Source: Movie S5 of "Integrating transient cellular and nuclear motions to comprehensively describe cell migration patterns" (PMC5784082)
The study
The authors film single cultured cells and their nuclei together, measure how far the centroid of each moves every minute, and ask whether the paired displacements can describe the activities that make up cell migration.

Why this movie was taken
It is one of five example movies, each chosen to show one typical migration mode, from untreated NIH 3T3 mouse fibroblasts. It is a single-panel overlay of two simultaneous recordings of the same cell: red fluorescent protein (RFP) marks the cell, shown here in magenta, and Hoechst 33342 marks the nucleus, which looks whitish in the overlay. Movies were taken with a 20x objective on fibronectin-coated glass. The supplement states 1-min intervals over 20 min, but the file has 209 frames, so the real time per frame is unsure. No clock or scale bar is visible in the frames supplied.

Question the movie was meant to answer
How do the outline of the cell and the position and shape of its nucleus change over time, and how do the two motions relate to each other?

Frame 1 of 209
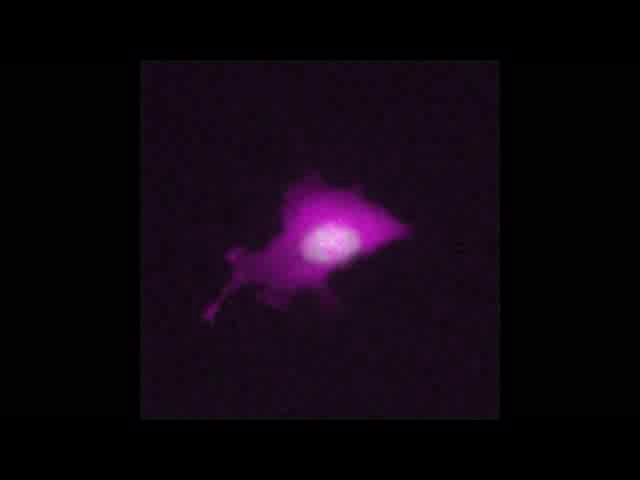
A single NIH 3T3 fibroblast is gripping fibronectin-coated glass, and the movie will ask how its nucleus moves as its outline changes. In fibroblasts generally, actin polymerisation pushes thin protrusions outward, integrins anchor them to fibronectin, and myosin II contracts the cell body and pulls old adhesions free. The nucleus is linked to actin and microtubules through LINC complexes in its envelope, so these forces can drag, push or deform it. Cell and nuclear centroids need not move together: a protrusion or a released tail can shift one well before the other.

Here the cell is spread but irregular, with several corners that are probably held by adhesions. RFP is strongest around the nucleus and toward one tapered end, which suggests thicker cytoplasm there if the signal follows cell depth. The opposite side thins into a weaker sheet, with short projections and one long, narrow process ending in a small knob. That process could be a retraction fibre or tail still stuck to the glass, or a slender exploratory protrusion; one frame cannot decide, nor show which end leads. The Hoechst-stained nucleus is a smooth oval within the thick body, close to one lateral edge, with no obvious pinching or indentation at this resolution.

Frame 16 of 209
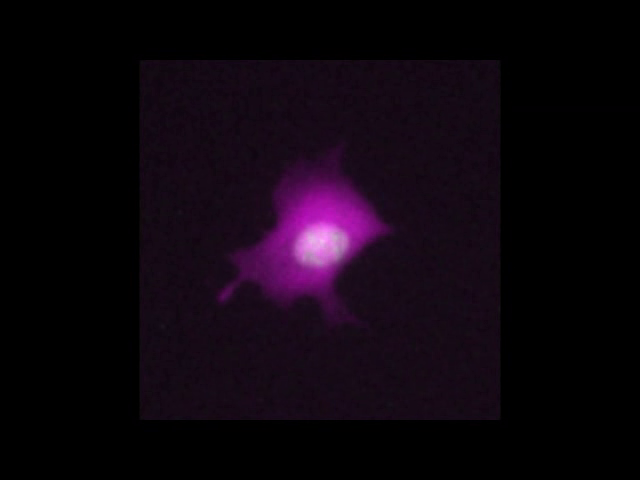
The fibroblast is exchanging one axis of spreading for another: it draws in both ends of its original long axis while pushing new membrane out along its flanks. The tapered tip and the knobbed process both shorten steadily, probably as myosin II tension pulls on weakening adhesions. The knobbed process now looks more like a retracting tail, although a failed exploratory protrusion would also shorten. Meanwhile a weak-RFP sheet spreads from the flank beyond the thick body and draws out into a point, and the short projection on the opposite flank lengthens into a forked arm. Both are probably actin-driven and gaining fibronectin contacts.

The nucleus drifts gradually away from the withdrawing tapered tip, nearly across the new protrusion axis, and becomes somewhat rounder. Loss of tension along the old axis could explain the rounding, with retracting cytoplasm pushing or cytoskeletal links pulling the nucleus. Opposing protrusions may partly cancel in the cell centroid, so large outline changes need not mean travel.

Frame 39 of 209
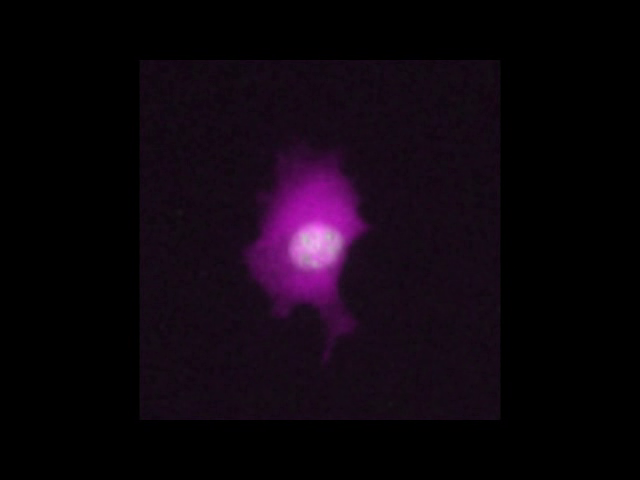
The fibroblast completes its change of axis: it takes the knobbed process fully back into the cell body and keeps drawing in the tapered tip, so it now lies elongated along the axis of its newer protrusions. Both withdrawals are gradual, without a visible snap, which suggests that adhesions slide or disassemble under myosin tension rather than rupture together. Full reabsorption fits a retracting tail, though a failed protrusion remains possible.

At one end of the new axis, the pointed sheet becomes a broad, blunt, weak-RFP lamella, probably through actin assembly along more of its edge. At the other, the forked arm loses its outer prong and sends out a thin extension in a different direction, as if testing the fibronectin.

The nucleus rounds further but shifts only slightly away from the tapered tip, much less than either retracting end moves. Opposing pulls probably nearly balance on it, so the cell is reshaping more than travelling.

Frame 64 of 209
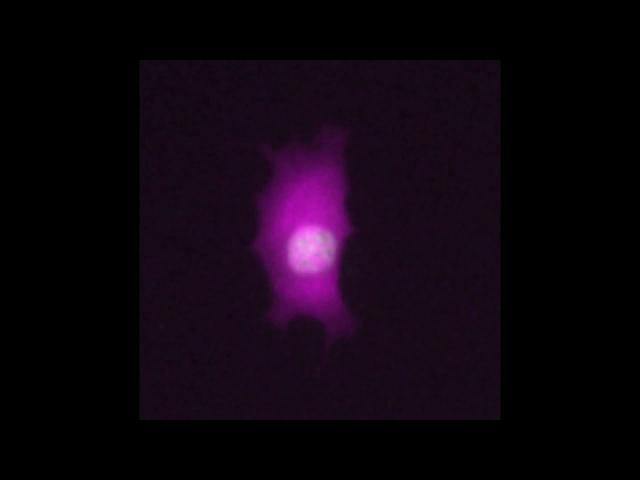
The fibroblast is now consolidating its new axis, stretching along it while narrowing around the nucleus. Both side corners, the remnants of the old axis, draw gradually inward, probably as myosin II tension shortens the cell's width and the adhesions there slide or turn over. Most of the new outgrowth comes late and at the lamella end: its blunt front gives way to two weak-RFP prongs at its corners, so actin assembly has probably become concentrated there. At the opposite end, the thin extension lengthens slightly early on, then roughly holds. The edge between that end's two arms stays smoothly concave, as expected of a contractile border strung between anchored points.

The nucleus becomes nearly round, losing most of its sideways elongation, while its centre shifts only slightly. Its chromatin pattern also turns, by roughly 10° in the same sense as the cell's earlier change of axis. Lateral squeezing by the narrowing body or its actin bundles could explain the rounding, but the turn shows that some torque also reaches the nucleus, perhaps through microtubule motors or moving cytoplasm. With both ends still extended, the cell shows no clear front, and its nucleus mainly changes shape while slowly rotating.

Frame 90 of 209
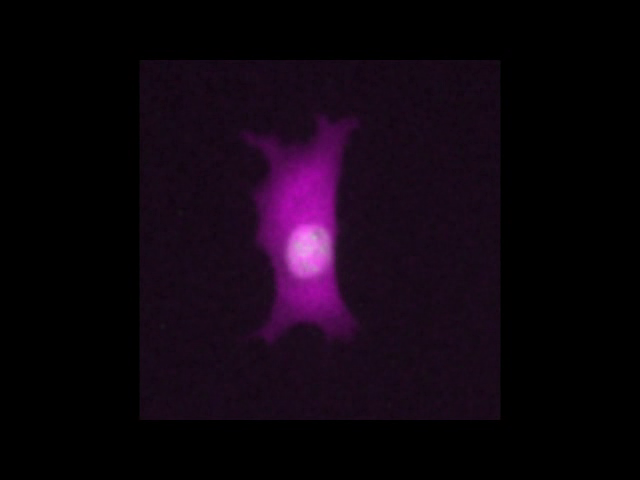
The fibroblast now concentrates its grip at four corners, two at each end, and pulls the edges between them taut. On the flank nearest the nucleus, the last side corner flattens gradually into a smooth, inward-curving border; the opposite flank also draws in but stays ragged, so some adhesions probably persist there. Myosin II tension along edge actin bundles would produce such arcs.

At the lamella end, both prongs lengthen, one sweeping outward and the other splitting at its tip late on, as if actin assembly is testing two directions. At the other end, the thin extension disappears early, so it was a failed probe or fibre, while the neighbouring short arm grows outward.

The nucleus changes from nearly round to an oval lying closer to the cell's long axis, shifting only slightly away from the flattening flank. Its chromatin pattern turns by about 12°, while the long axis of its outline swings by about 33°. Both reshaping and true rotation are therefore at work: rotation accounts for part of the swing, and lateral squeezing or lengthwise tension probably for the rest. Nuclear shape follows the cell's outline while outgrowth at both ends leaves little net travel.

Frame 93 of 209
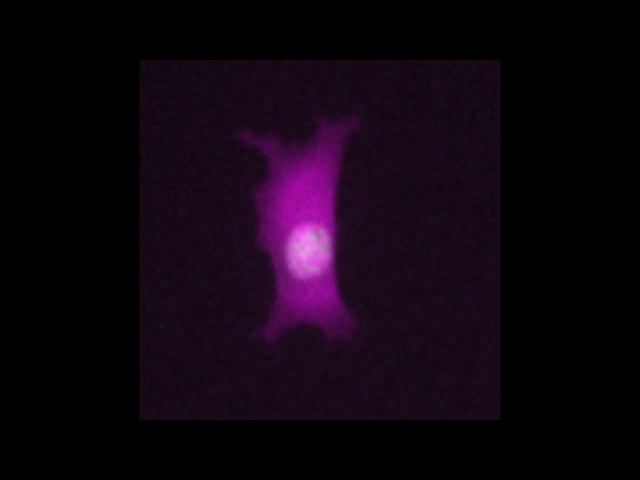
The fibroblast holds its four-cornered, stretched shape almost unchanged over these few frames, so adhesion and contractile tension are probably close to balance. The one clear advance is at the lamella end, where the outward-sweeping prong creeps a little farther from the body as a thin, weak-RFP tip, probably by local actin assembly. The neighbouring prong keeps its split tip without either branch winning, and the two arms at the opposite end stay in place.

The nucleus keeps its lengthwise oval shape and its place beside the smooth flank, and its Hoechst pattern does not visibly turn, so nuclear rotation is not detectable here. A slender tip can therefore extend without measurably moving the nucleus, probably because it adds little pull compared with the established anchors. The interval is too short to tell whether this prong will become the leading edge.

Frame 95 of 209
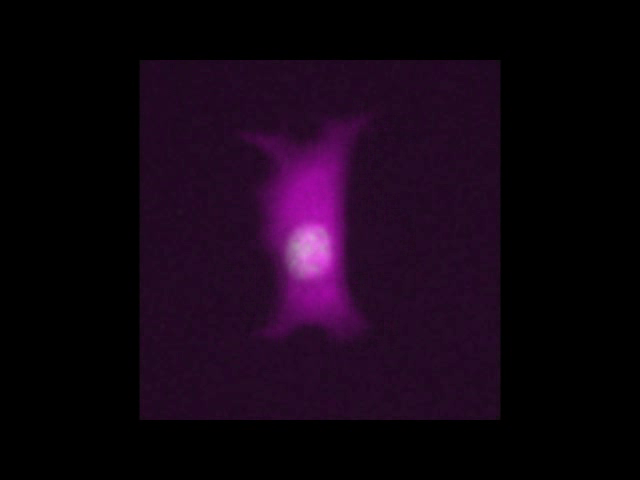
The fibroblast keeps its grip and its four-cornered shape over these few frames, and an apparent sideways lurch of its body is almost certainly not real movement. The whole RFP outline, including the front prongs, both rear arms and both flanks, slides as one piece toward the smooth side by about a seventh of the nucleus's width, while the Hoechst-stained nucleus does not move, turn or change shape. Anchored tips would stay behind if the cell body were pulled across, and these do not. The nuclear RFP slides with the outline, and RFP brightens in the empty field too, so the two recordings have probably come out of register; neighbouring recorded images are also blended here, which blurs every edge.

The rim of cytoplasm that now seems to separate the nucleus from the smooth flank is part of the same offset. The split prong looks like a single, longer point, but the blending could hide its inner branch, so the outer branch cannot yet be said to have won. Nothing in these frames shows cell movement independent of the nucleus.

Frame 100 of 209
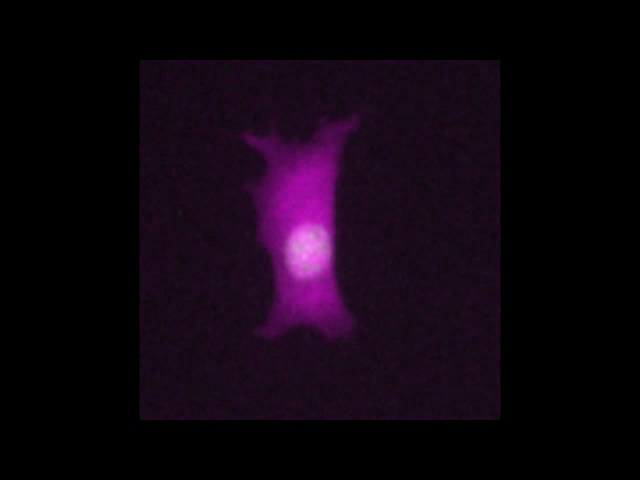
The fibroblast stays anchored in its four-cornered shape, and its apparent lurch grows a little further and then reverses completely without the nucleus moving. The RFP outline slips back toward the ragged side as its edges sharpen and the empty field darkens again, with flanks and tips returning together and the cytoplasmic rim beside the nucleus nearly vanishing. Meanwhile, the Hoechst-stained oval keeps its place and shape. This there-and-back shift of the whole outline confirms that the two recordings were out of register, so these frames should not count as cell displacement independent of the nucleus.

In the sharper view, the split prong still has a short, faint inner branch beside its longer outer one, so neither has fully won. A fine spike on the neighbouring prong and a small point on the ragged flank suggest continuing actin probing or local adhesions, though blur may simply have hidden them. With all four corners still extended, contractile tension probably remains nearly balanced, and neither end yet leads.

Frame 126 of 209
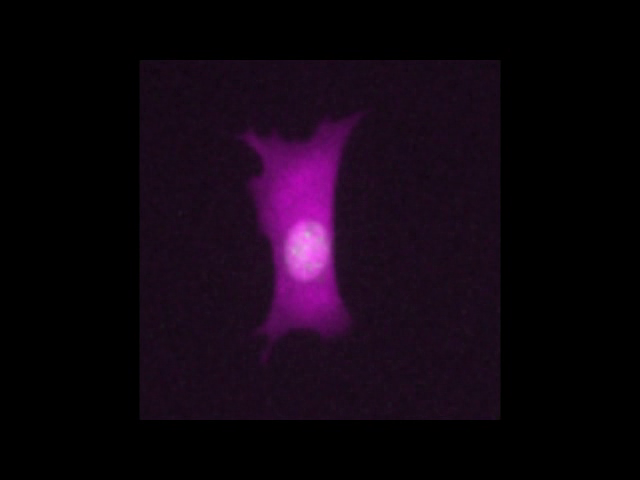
The fibroblast keeps its four-cornered stance while still probing the fibronectin from both ends, so its established anchors probably continue to balance. At the lamella end, the split prong slowly draws out to a sharper, longer point, and its inner branch becomes a small corner on a broader wedge, probably as actin assembly fills the gap between branches. The neighbouring prong first lengthens, then late on pulls back close to its starting reach, as expected if the new tip failed to anchor firmly.

Late in the interval, the opposite end sends out a thin process from the arm on the ragged side. It reaches beyond the previous cell edge, which favours fresh protrusion over a retraction fibre. The small point on the ragged flank persists as a blunt lobe beside a deepening notch, suggesting a retained adhesion there.

The nucleus hardly travels, but it is not passive: its chromatin pattern turns by a further 12° or so, bringing its oval closer to the cell axis as it lengthens slightly. Because the cell's own axis holds still meanwhile, the nucleus is still catching up with a turn the outline has already finished. Lengthwise tension and lateral squeezing probably still shape it, while slow cytoskeletal flow or microtubule motors may rotate it.

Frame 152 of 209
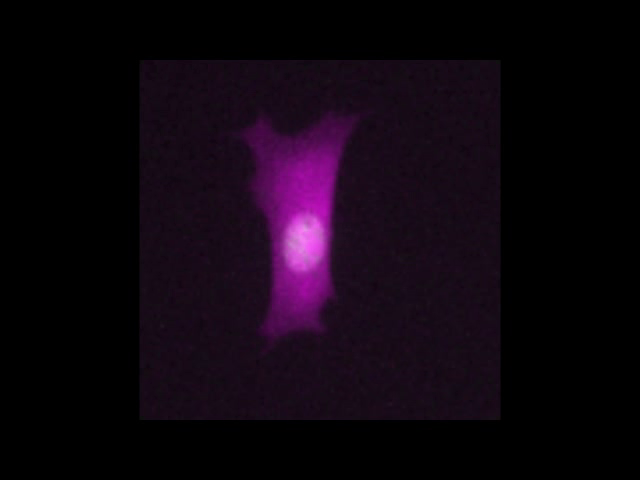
The fibroblast begins to favour its lamella end, as the opposite end loses grip. There, the arm on the smooth-flank side draws in slowly at first, then faster late on, leaving a small spike and a fresh notch. Myosin II tension is probably pulling the edge away from weakened adhesions, with the spike marking one that still holds. The thin process on the other arm shortens and fades, so that probe probably failed to anchor.

At the lamella end, the ragged-side prong broadens and gains a second, forward point, the notch behind it fills, and the other prong's inner corner advances although its long outer tip thins. Actin assembly is probably widening these footholds.

The nucleus first completes its slow rotation, its chromatin turning only a few degrees more, and then moves toward the lamella end by about a tenth of its length, mostly late on as the arm retracts. Released rear tension could let forward pulls win, or contracting rear cytoplasm could push it. A brief sideways Hoechst offset during this shift is channel misalignment, since the nuclear RFP does not share it, but the forward advance appears in both signals. Sustained travel remains unproven.

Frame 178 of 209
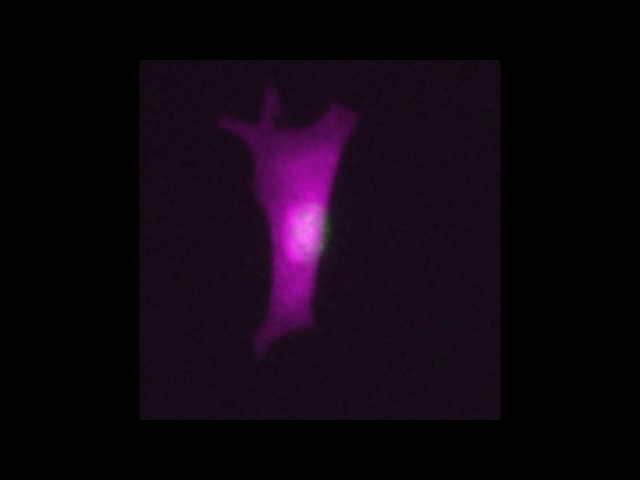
The fibroblast now looks polarised toward its lamella end, which keeps building footholds while the opposite end narrows into a tail. The ragged-side prong divides into two slender arms, one reaching outward and the other forward, the latter lengthening fastest late on. Local actin assembly probably drives both. The neighbouring prong loses its fine outer tip but broadens at its inner corner.

At the opposite end, the small spike on the smooth flank is absorbed early, its notch disappears, and that flank draws steadily inward, probably because myosin II tension overcomes the adhesion that held it. The ragged-side arm remains extended and lengthens slightly, so the tail has not released.

The nucleus gradually moves toward the lamella end, extending its earlier shift and favouring real forward transport, by pulling from ahead or squeezing from behind. The late sideways displacement of Hoechst beyond the RFP edge is channel misalignment, because the nuclear RFP stays inside the body. With the tail anchored, the cell still stretches more than it travels.

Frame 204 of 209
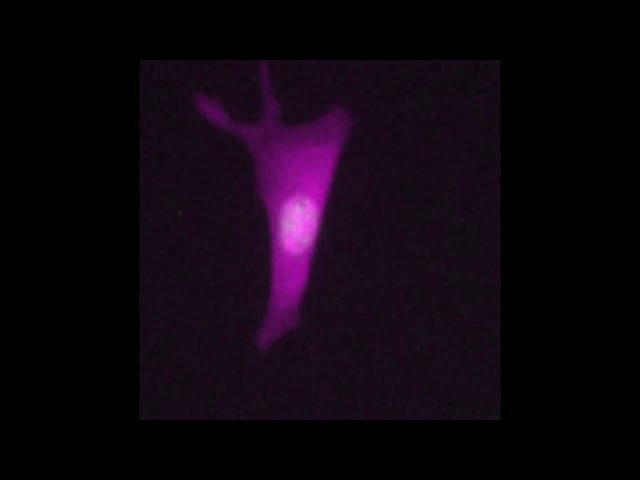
The fibroblast deepens its polarity, reaching farther from the lamella end while its rear narrows into a tail. Both slender arms change little at first, then lengthen. The forward arm draws out to a thin tip that reaches the image border, so its full length is unknown, while the outward arm bends forward and late on thickens into a club. Actin assembly probably drives this, with cytoplasm or a small lamella filling the club. The neighbouring prong pulls in slightly, so advance is now concentrated on one side.

At the rear, the smooth-flank corner draws steadily inward and nearly merges into the tail, and the tail tip begins to shorten slightly. Myosin II tension is probably overcoming weakening adhesions, though the tail has not released.

The nucleus creeps a little farther forward, much less than the arms extend, and stays oval without clear rotation. Hoechst and nuclear RFP overlap again early on, supporting misalignment as the cause of the earlier sideways offset. Nuclear transport thus follows the polarising body, lagging its fastest protrusions.

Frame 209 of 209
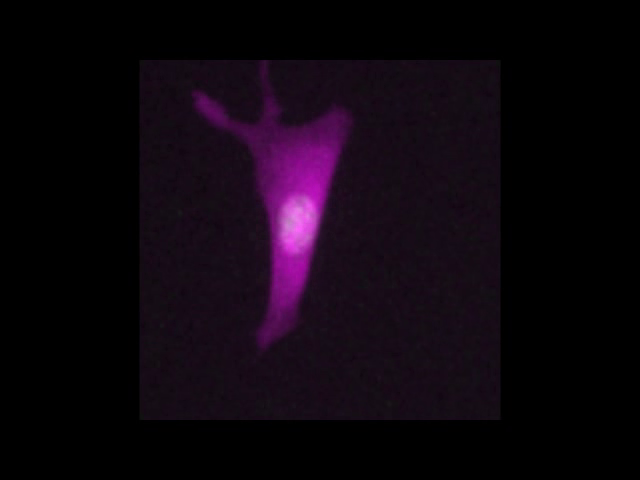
The fibroblast ends the movie still stretched between a probing front and an anchored tail, with little change over these few frames. The club-ended outward arm extends slightly and sharpens at its tip, probably by local actin assembly on new fibronectin contacts. The forward arm still runs out of view, so its growth cannot be judged. The neighbouring prong and the tail hold their places, suggesting that rear adhesions still resist myosin II tension and that the tail's slight earlier shortening has not become a release.

The nucleus stays oval and does not turn. Its tiny offset is within the channel misalignment seen before, so it is not clear movement.

Across the movie, this cell's tips and edges move faster and farther than its nucleus, but the nucleus has not merely been reshaped. Its chromatin turned by about 50° before forward transport was under way, lagging the earlier turn of the cell's own axis. It also travelled twice, first away from the withdrawing tapered end and later, roughly at right angles to that, toward the lamella end as the rear gave way. That second timing fits a nucleus held by opposing tensions until one side weakens, but those forces were not measured here.

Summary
A fibroblast moves by pushing actin-driven protrusions outward, anchoring them to fibronectin and contracting with myosin II, while cytoskeletal links pass these forces to the nucleus. Those molecules are known from other work; this movie shows only outline and nucleus. Times are frame numbers because the real interval is uncertain and the file blends neighbouring recorded images.

The supplement lists this movie as large-angle turning. From frames 1 to 39 the cell withdrew both ends of its first long axis and spread along another about 60° away. By frame 90 it was stretched between four corners with drawn-in flanks. Its nucleus drifted away from the withdrawing tapered end, passed from a sideways oval through nearly round to a lengthwise oval, and rotated: its chromatin turned about 50° by frame 140. From frame 90 to about 126 both ends probed while the nucleus turned but hardly travelled, as if opposing tensions balanced. Late in frames 126–152 one rear arm retracted and the nucleus began moving toward the lamella end. By frame 209 the front had forked into two long arms, the rear had narrowed to a still-attached tail, and the nucleus had advanced by about half its length.

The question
The movie answers much of the question for this one cell. The outline's tips move faster and farther than the nucleus, and the nucleus follows the cell's turn late: the cell axis has turned by frame 39, whereas the nuclear axis, about 70° in all, is still turning up to about frame 126. The two positions are poorly coupled at first. Over frames 1–93 the nucleus moves about 0.4 of its length, fastest in frames 1–16, while the cell's centre moves less and in a direction some 55–75° different. From about frame 140 they move together: over frames 126–209 both head toward the lamella end within about 10° of each other, the nucleus covering roughly three quarters of the cell centre's distance. The nuclear path therefore turns by about a right angle. Channel misalignment (around frames 95, 148 and 178) makes small sideways offsets unreliable, and the forward arm leaves view by frame 204, so late cell displacement is slightly underestimated. The forces, and which motion drives which, remain unresolved.

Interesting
1. The nucleus both rotates and reshapes, and its rotation continues long after the cell's axis has settled, then stops as forward transport begins. In other work, nuclear shape can follow moving cell boundaries through the cytoskeleton between them (PMC8730821); that could explain the reshaping, while cytoplasmic flow or microtubule motors might supply the torque. Confidence in the rotation is good in projection, low for its cause. Tracking chromatin landmarks in 3D, with and without LINC disruption or dynein inhibition, would test it.

2. Nuclear advance begins as a rear corner retracts, after long probing at both ends. Rear release may let the nucleus move, by forward pulling or rear squeezing, although the front broadens over the same frames. Timing support is moderate, but causation is weak in one cell. Laser-cutting one rear adhesion, or locally inhibiting myosin II on either side of the nucleus, would separate these.

3. The flank nearest the nucleus becomes a smooth border, while the opposite one stays ragged longer. A contractile actin cable there might squeeze or confine the nucleus, or the nucleus may simply happen to lie there. Confidence is low. Imaging actin and paxillin, then cutting the edge bundle and watching for nuclear recoil, would test it.

